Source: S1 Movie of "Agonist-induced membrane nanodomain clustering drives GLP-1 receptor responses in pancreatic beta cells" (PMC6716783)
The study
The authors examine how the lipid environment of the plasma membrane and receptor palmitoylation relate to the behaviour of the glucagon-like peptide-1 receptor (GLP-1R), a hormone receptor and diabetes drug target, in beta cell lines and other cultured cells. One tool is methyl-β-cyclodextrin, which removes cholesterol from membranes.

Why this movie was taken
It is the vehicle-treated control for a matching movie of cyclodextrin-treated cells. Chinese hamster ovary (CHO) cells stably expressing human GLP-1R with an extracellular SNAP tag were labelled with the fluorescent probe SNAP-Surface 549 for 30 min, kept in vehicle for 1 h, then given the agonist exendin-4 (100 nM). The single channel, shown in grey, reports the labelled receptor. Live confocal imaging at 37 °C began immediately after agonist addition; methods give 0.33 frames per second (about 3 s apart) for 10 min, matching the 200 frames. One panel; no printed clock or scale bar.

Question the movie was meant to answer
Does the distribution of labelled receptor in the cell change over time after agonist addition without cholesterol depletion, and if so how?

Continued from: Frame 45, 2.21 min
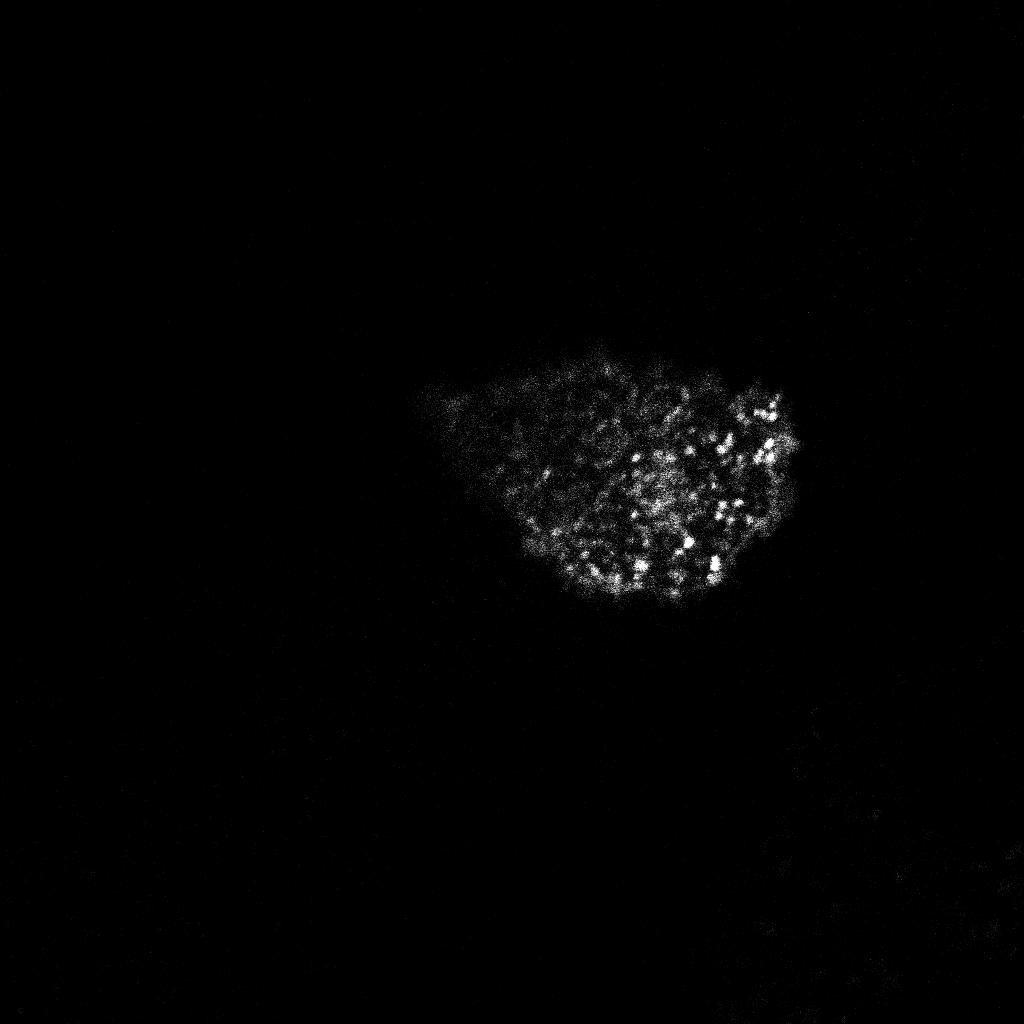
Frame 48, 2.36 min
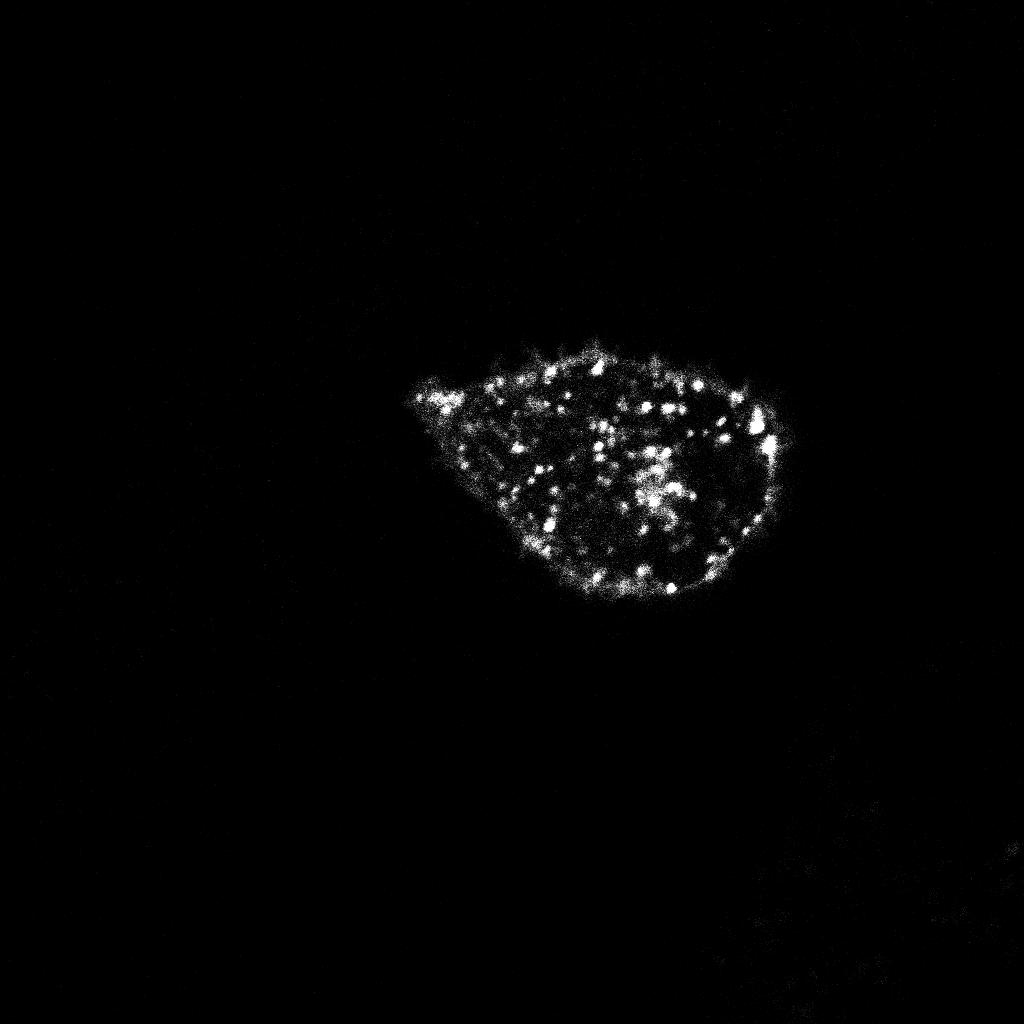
GLP-1R is now mostly in discrete puncta, both along the plasma membrane and deep inside, and this section gives the first fair test of net uptake. The change within these 9 s is not new endocytosis: outline and pointed end sharpen together as the section returns toward mid-cell. But a section that similarly clips the edge of the nucleus was in view at about 0.65 min. Since then the share of label lying away from the cell edge has risen from about one half to about 60%, while the membrane line has dimmed by roughly a quarter to a third, the shift expected if surface receptor is moving inside. Receptor reappears strongly at the pointed tip, confirming that its fading was focal. The remaining surface receptor forms a thin, beaded line, probably clusters at endocytic sites or endosomes just beneath.

The diffuse perinuclear patch resolves into a tight group of bright vesicles, with over twice the label it held at the start. This suggests that endosomes gather there, perhaps around the microtubule-organising centre, although some may predate exendin-4.

At the blunt edge, neighbouring puncta merge into one bright mass, then appear as two elongated bodies, one on the membrane and one just inside, by endosome reshaping or overlap. The two-lobed body at the lower corner is again a dimmer patch against the margin, weakening my reading of it as a budding endosome.

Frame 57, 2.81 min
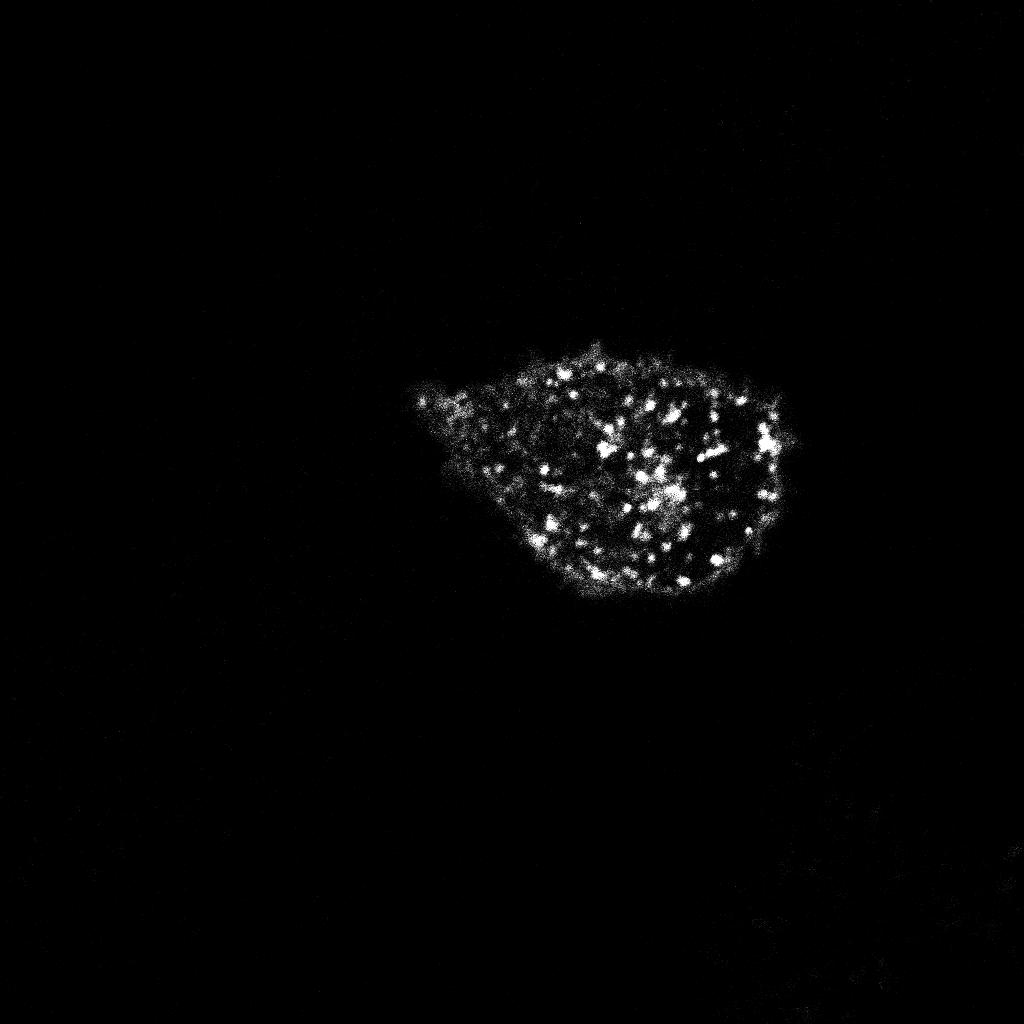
GLP-1R is increasingly held in large, discrete endosome-like bodies in the blunt half of the cell, in line with continuing uptake and consolidation of the internalised pool. On the cytoplasmic side of the perinuclear cluster, two small vesicles become one brighter body by about 2.5 min. This body touches a second group at about 2.6 min, then parts from it by 2.8, so that second contact is docking or overlap rather than fusion. Nearer the nuclear end, another two neighbouring vesicles become one by about 2.55 min, and it stays single, as expected of endosome fusion or tight clustering, which this resolution cannot separate.

Near the blunt edge, the membrane line breaks into puncta, several now just inside it, and a short row of receptor-bearing spots, perhaps a tubular endosome or a chain of vesicles, appears at the end.

The flattened patch at the lower corner again condenses, this time into a compact body just inside the margin that lasts for several frames. This partly restores my reading of it as a budding endosome, although scission is still unresolved.

Toward the pointed end, edge and vesicles soften together into grain, so focus is probably drifting there again; that loss is not evidence of uptake, and some vesicle gain elsewhere may be focal too.

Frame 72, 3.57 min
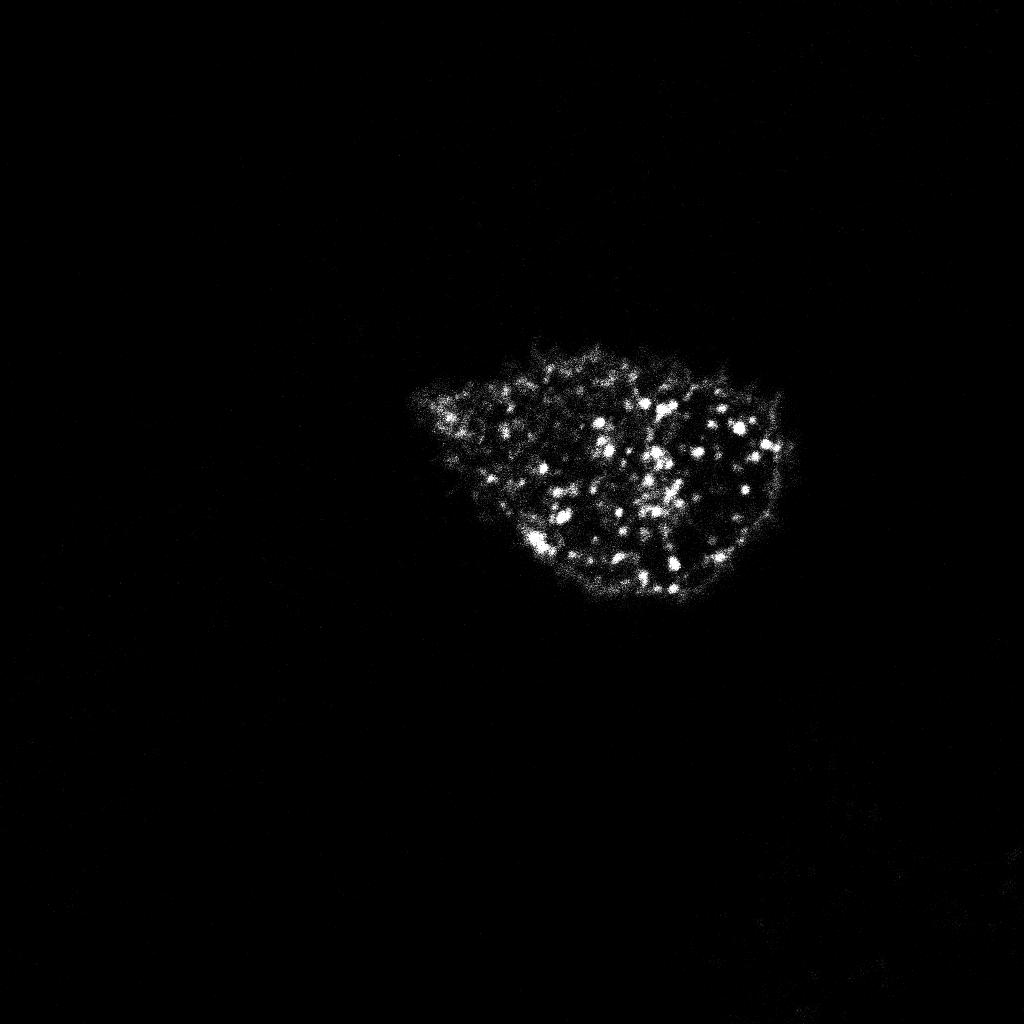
GLP-1R in the blunt half continues to move from the plasma membrane into endosomes, and here the evidence is less confounded because that edge stays in view. The bright mass on the blunt edge breaks up. By 3.3 min a large receptor-bearing body sits clearly inside the membrane and persists, leaving behind a thin line with few puncta. Its origin in that mass is likely, but no continuous track or scission is resolved.

Endosomes also keep regrouping. Along the lower margin several vesicles crowd together at 3.42 min, then separate within about 9 s, which favours transient clustering over fusion. By contrast, a patch where this margin slopes toward the pointed end enlarges around 3.2 min and stays at the cortex, so receptors or endosomes may be accumulating there. The perinuclear group persists but changes arrangement from moment to moment, as expected of mobile endosomes.

The pointed half remains grainy, so its faint edge still cannot be read as receptor loss.

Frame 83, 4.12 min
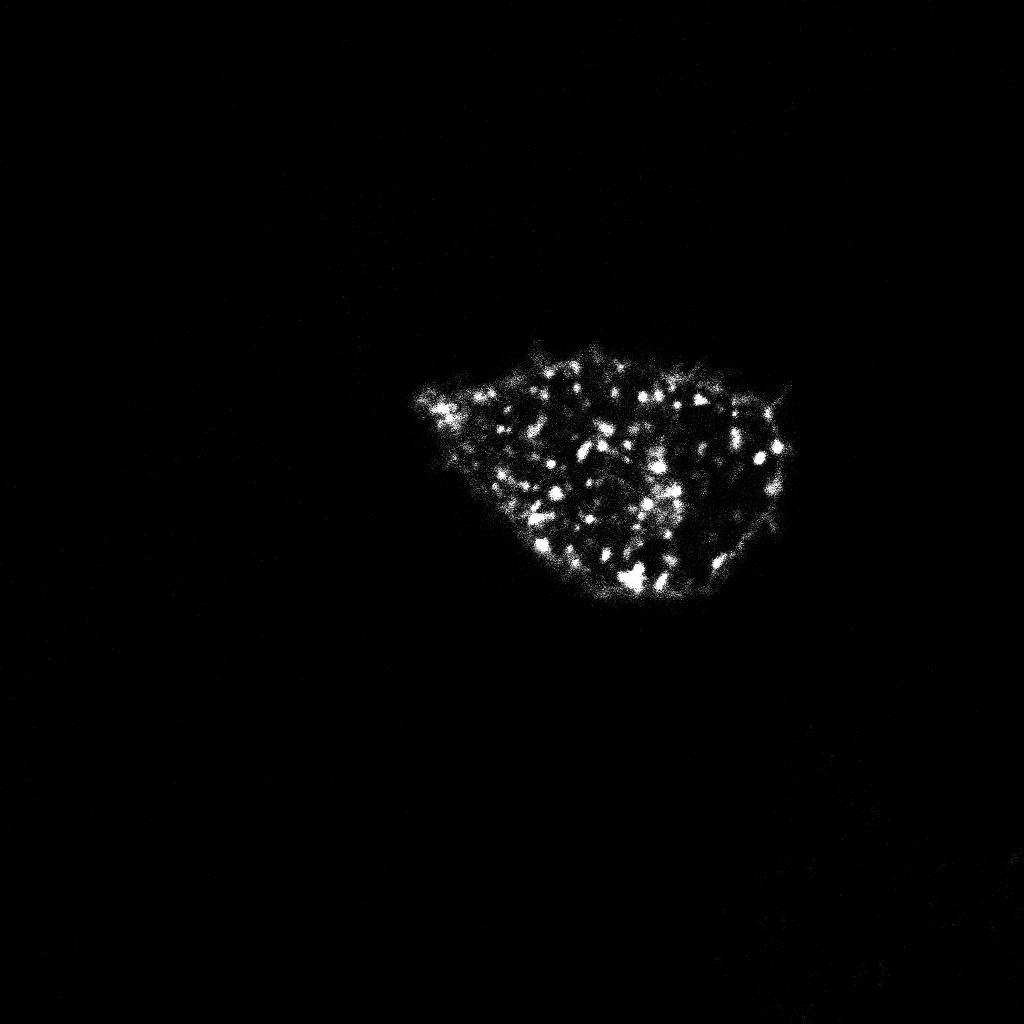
GLP-1R is now mostly in discrete endosome-like vesicles spread throughout the cell, and the internalised pool keeps regrouping. Near the lower margin, separate vesicles present at 3.92 min come together by 4.02 min into one large, bright body, which is still there at 4.12 min but visibly lobed. The lobes favour endosomes docking or clustering, perhaps with partial fusion, over a single smoothly merged compartment; a few seconds is also too short to tell whether it will last.

The cortical patch toward the pointed end shrinks by about 3.9 min to a compact spot, with vesicles just inside it, so the accumulation I suggested earlier was at least partly transient. The large body inside the blunt edge becomes dimmer and elongated, by reshaping or movement out of the section.

Grain in the pointed half partly clears, revealing vesicles there, so that apparent gain is probably focal. The perinuclear group looks more diffuse, through dispersal or focus. Some receptor remains as a thin, patchy line on the blunt edge, so uptake is incomplete.

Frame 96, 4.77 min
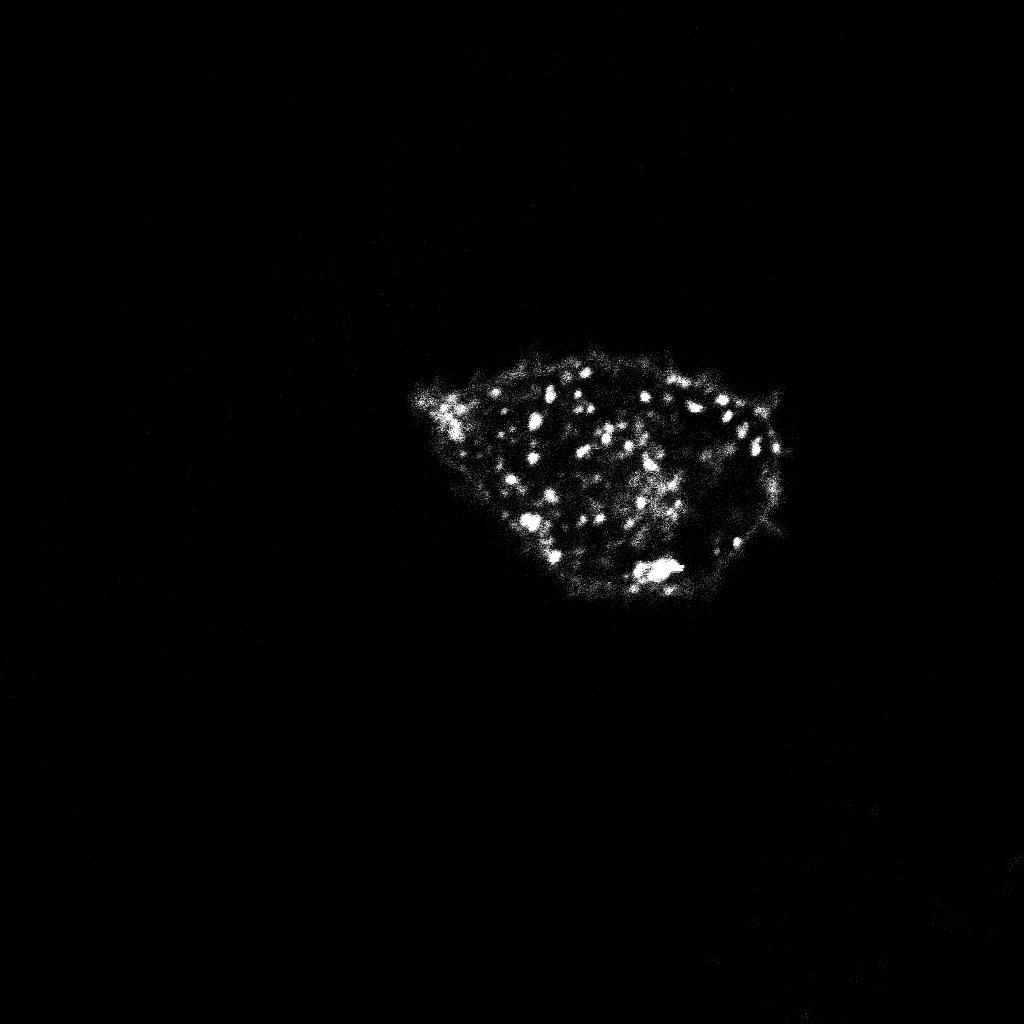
GLP-1R is gathering into one large endosomal mass beside the lower margin while the surface line stays thin. The lobed body touches its neighbour at 4.22 min, parts from it by 4.32, then joins again by 4.42 and stays together as a broader mass to 4.77, about half as large again as at 4.12 min. This reversible contact before lasting association suggests endosomes that dock or tether first. Fusion may follow, but the uneven outline at the end still allows a tight cluster.

At the blunt end, receptor puncta bead the edge until about 4.4 min, then mostly disappear from it, leaving a dim line, while several bright vesicles lie in a row just inside. The edge itself stays visible, so focal drift alone is a poor explanation, and inward movement of receptor is likely, although neither scission nor a continuous track links the two.

The perinuclear group persists as a hazy patch with shifting vesicles. Distinct vesicles elsewhere hardly change in number, so the mass grows by local gathering rather than by a general consolidation of endosomes. Residual receptor at the edge shows that uptake remains incomplete.

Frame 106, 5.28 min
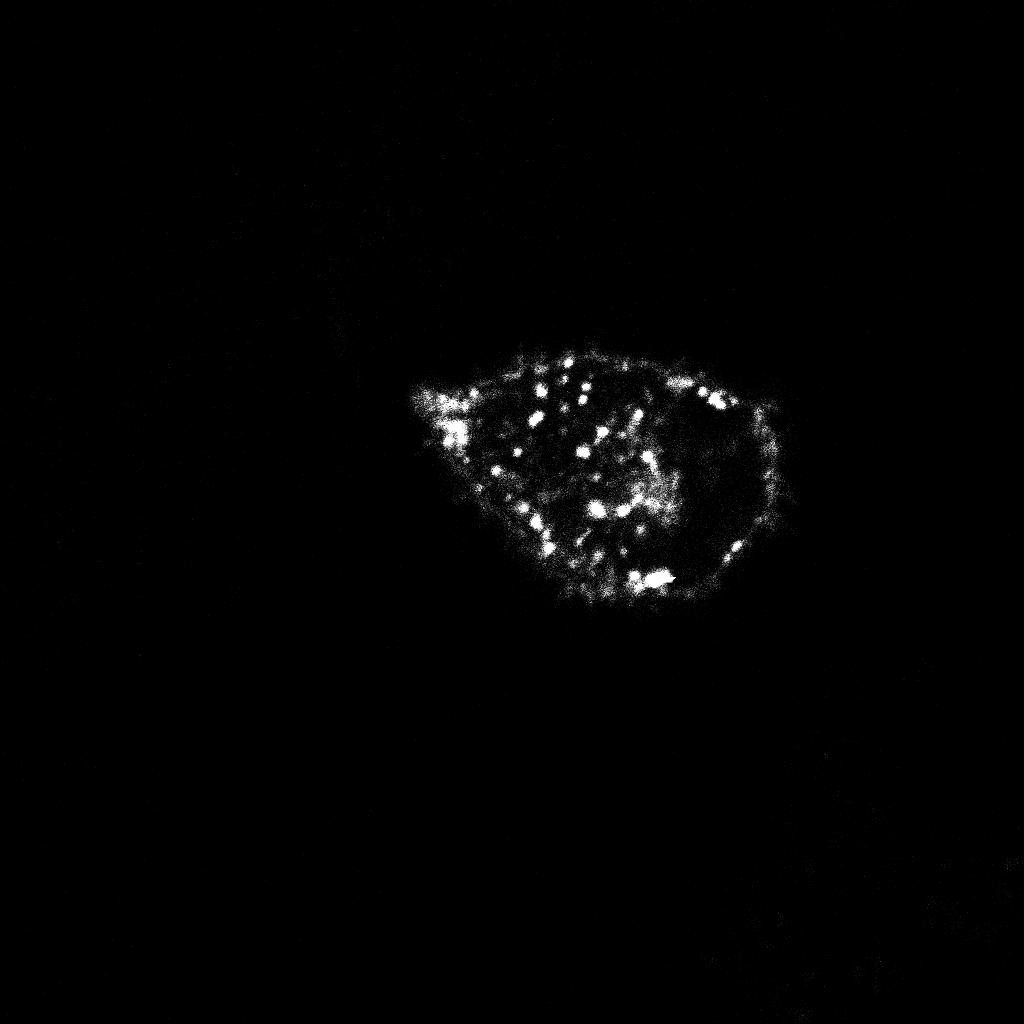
GLP-1R stays mostly in endosome-like vesicles, and over this interval they move and rearrange without a clear further drop in surface receptor. The clearest movement is inward: a small vesicle just inside the margin toward the pointed end leaves it at about 5.0 min and, stepping frame by frame and brightening, probably becomes the large round endosome that reaches the perinuclear patch by about 5.2 min and stays beside it. A fast, nearly straight run of this kind, lasting some 12 s, fits motor transport along a microtubule, although the vesicle is faint in one frame and its identity across that step is likely rather than certain.

At the nuclear end, the row of vesicles just inside the edge thins to one or two by 5.03 min, and the last ends against the edge, which becomes a beaded band again. This weakens my last reading of that row as newly internalised receptor; the vesicles may hover at the cortex or slip out of the section. The nuclear area darkens and sharpens too, so focus has probably moved deeper into the nucleus.

The mass at the lower margin repeatedly shows two lobes and ends smaller and nearer the edge, favouring docked endosomes over complete fusion. The patch itself looks more compact against the nucleus, consistent with endosomes gathering there. Bright patches persist at the pointed tip, perhaps clustered receptors, cortical endosomes or folded membrane.

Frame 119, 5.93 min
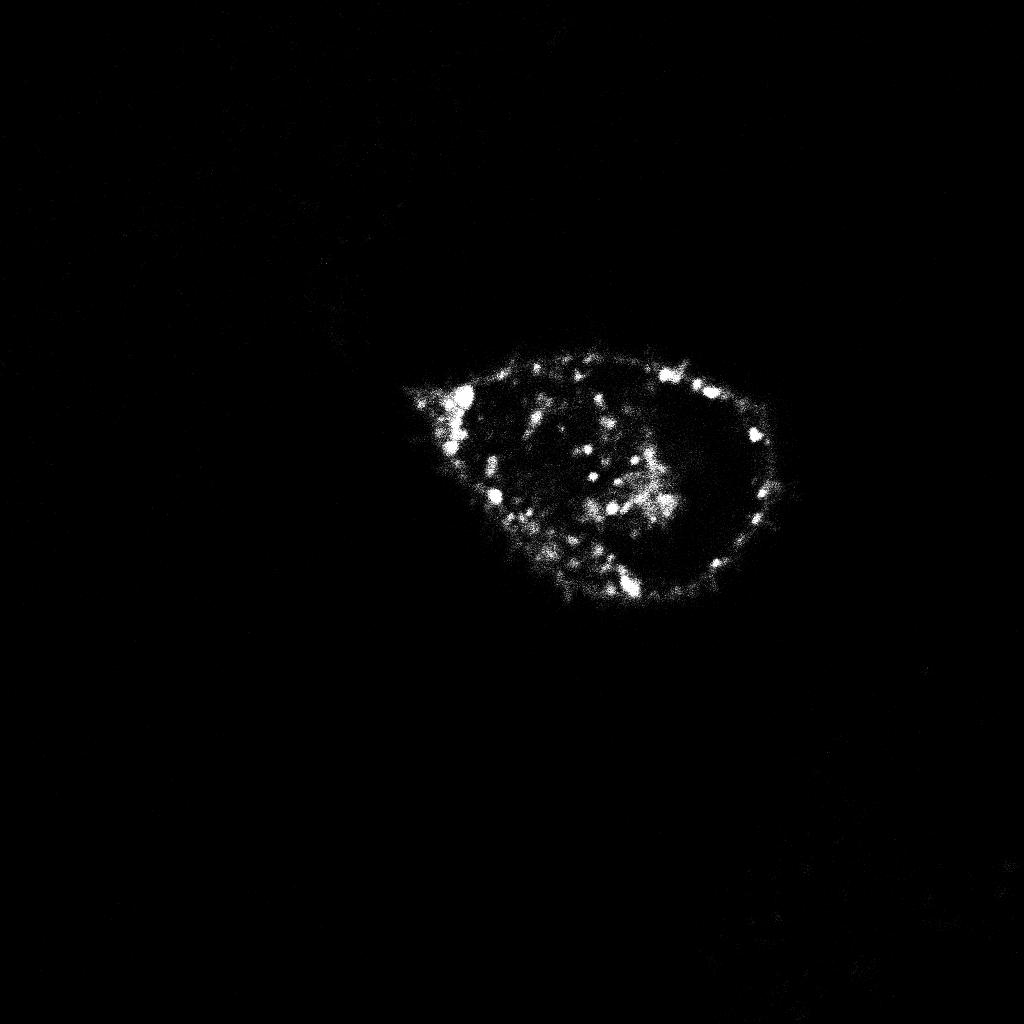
GLP-1R along the nuclear end is gathering from a diffuse, beaded band into discrete spots. A bright one appears near the upper nuclear edge by about 5.5 min and persists, and by 5.93 min several more dot a thinner line. Receptors may be clustering at endocytic sites, but here the nucleus leaves only a thin rim of cytoplasm, so endosomes pressed beneath the membrane would look the same. The larger, cleaner nuclear area suggests focus is still changing, and some sharpening is optical.

The mass at the lower margin loses its two-lobed form, becoming one compact, rounder body by 5.63 min that stays single while later shrinking and elongating. That revives fusion as a possibility, though one lobe may simply have left the section. Nearby, the row of bright vesicles toward the pointed end breaks up into fainter, scattered spots, while patches at the base of the tip merge into a brighter band.

The perinuclear receptor pool persists against the nucleus as a broad, mobile cluster. No clear further net uptake is evident.

